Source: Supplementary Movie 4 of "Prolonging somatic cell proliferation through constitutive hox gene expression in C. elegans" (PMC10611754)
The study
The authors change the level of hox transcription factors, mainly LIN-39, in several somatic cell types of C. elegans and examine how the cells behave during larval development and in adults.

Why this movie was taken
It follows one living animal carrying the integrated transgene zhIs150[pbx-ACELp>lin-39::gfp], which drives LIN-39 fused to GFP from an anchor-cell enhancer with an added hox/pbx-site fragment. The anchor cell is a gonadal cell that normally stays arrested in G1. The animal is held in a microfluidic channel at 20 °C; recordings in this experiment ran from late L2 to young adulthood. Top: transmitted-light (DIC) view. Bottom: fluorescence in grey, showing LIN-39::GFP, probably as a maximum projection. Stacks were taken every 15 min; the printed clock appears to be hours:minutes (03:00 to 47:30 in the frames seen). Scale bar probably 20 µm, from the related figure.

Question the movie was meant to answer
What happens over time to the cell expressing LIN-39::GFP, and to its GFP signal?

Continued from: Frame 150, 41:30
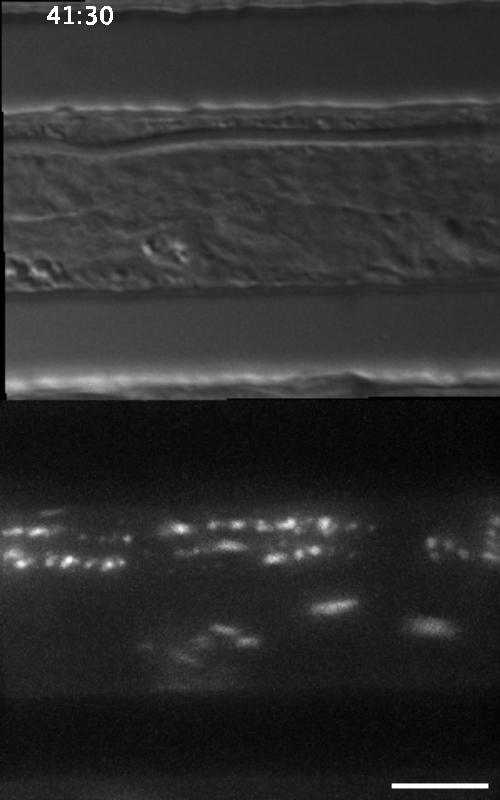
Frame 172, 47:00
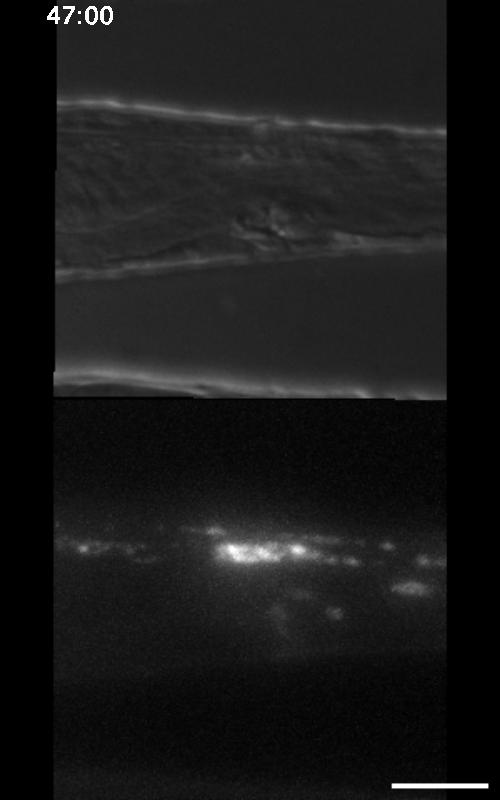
The anchor-cell descendants neither divide again nor renew LIN-39 production; the fusion protein is declining, most clearly beside the vulva. The larger body there has lost more than half its signal by 46:00, while the outer nucleus has lost only about a fifth. The small body fades more slowly than its neighbour and becomes the brighter of the two from about 45:00. It therefore keeps LIN-39 on its own, which favours an independent nucleus or micronucleus with a working envelope over debris. The decline probably reflects loss of LIN-39 outpacing synthesis in adult-stage cells, although at 47:00 the whole image is also weaker. The outer nucleus stays about 20 µm from the pair, so it is no longer moving outward.

The fourth body returns to about 28–33 µm from the outer nucleus and holds there through 46:00, so its approach at 41:30 was temporary distortion. Its signal stays steady while the vulval pair fades. Its rounded, nucleus-like shape and independence from the sliding gut granules favour a LIN-39-expressing uterine nucleus over gut autofluorescence, but its lineage remains unknown. By 47:00 it would probably lie outside the view.

The signal beneath the pair resolves into a hook around the vulva, making vulval-cell expression more likely. Dense intestinal regions slide repeatedly past, and the body narrows at 47:00, probably through movement or channel confinement rather than growth.

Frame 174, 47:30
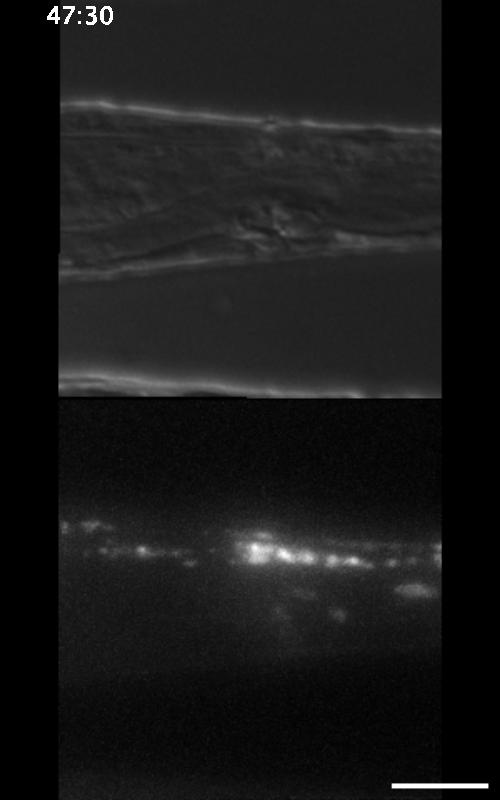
The anchor-cell descendants do not divide again in this last half hour and remain weakly LIN-39::GFP-positive. The outer nucleus, about 20 µm from the vulva, is still clearly brighter than the two faint bodies beside it, and all three keep their spacing. LIN-39 shows no further clear fall in these bodies, while the hook around the vulva becomes slightly harder to see, a change too small to read as shutdown.

The intestine does move: its granules slide about 10–12 µm along the body toward the outer nucleus's side, and the brightest cluster spreads into a line. The nuclei stay fixed to the vulva as the gut passes, supporting their identity as gonadal nuclei rather than gut autofluorescence.

Over the whole movie, the LIN-39-expressing cell probably divided once, and its daughters probably attempted a second, uneven mitosis before LIN-39 declined. This fits Hox expression overriding anchor-cell arrest without sustained proliferation, but one animal without a control cannot prove the cause.

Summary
The anchor cell normally stays arrested in G1 while it induces the vulva and connects it to the uterus. Here an anchor-cell enhancer makes it express the Hox factor LIN-39::GFP. The fusion protein builds up in one nucleus from 03:00 to 05:30, and that nucleus remains single through 09:30. LIN-39 disperses briefly at 09:45 and two similar nuclei are present at 10:00, so the cell has divided. The vulva still invaginates between 16:45 and 22:15, pressing the daughters together at its apex, while probable vulval cells express LIN-39 transiently. The daughters' signal shrinks by 22:15–22:45 and then grows more than fourfold in area by 24:45. At 28:00 LIN-39 disperses into one cloud, then from 28:15 to 29:00 it reappears in what become three unequal bodies, consistent with a second, faulty mitosis. One nucleus moves outward from about 32:15 to 35:00, leaving the other two bodies near the vulva. LIN-39 falls strongly between 30:45 and 35:00, holds until about 41:30, then fades beside the vulva, with no further division seen. A fourth nucleus-like body appears farther out from 39:00. Brief disappearances and stretching (29:15, 30:30, 35:30) reflect body or gut movement.

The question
The movie answers this partly. The LIN-39-expressing cell divides once between 09:30 and 10:00: one nucleus, a dispersed signal, then two nuclei still paired at 11:15. A second division attempt is likely but less certain, resting on dispersal at 28:00 and three unequal bodies by 29:00. The GFP signal rises early, stays high or saturated through about 30:45 with a dip near 22:30, drops by 35:00 and is faint beside the vulva at 47:30. Loss of arrest is well supported, but cytokinesis, DNA replication and lineage are not resolved. One animal without a control cannot show that LIN-39 caused the divisions, or that it sustained its own expression.

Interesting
First, the late mitosis yields unequal bodies. The smallest, about 3 µm, separates from the largest and keeps LIN-39 for the rest of the movie. Cells forced out of arrest may segregate chromosomes poorly or share cytoplasm. Confidence is moderate for mitosis and low for a micronucleus; histone and membrane markers imaged every 1–2 minutes would test both.

Second, probable vulval descendants express LIN-39::GFP from about 13:00 and lose most of it by 22:15, initially more on one side. Their endogenous LIN-39 may act transiently through the hox/pbx site. Confidence is high for the transient signal, low for the mechanism. Mutating the site, or tracing lineages alongside tagged endogenous LIN-39, would test it.

Third, one nucleus elongates to about 11 µm, moves outward, then stays roughly 20 µm from the others, and a further nucleus gains signal about 30 µm beyond it. They may belong to the uterine syncytium that the anchor cell normally joins [PMC10328527], or be separate cells. In the companion recording of an aff-1(lf); fem-2(ts) animal with the same transgene, the LIN-39 nuclei stay in one tight cluster and brighten instead. That would fit AFF-1-dependent fusion spreading and diluting LIN-39, but stage and genotype both differ. Confidence is high for displacement, low for fate; a membrane marker and a uterine seam reporter in stage-matched animals with and without AFF-1 would distinguish these.

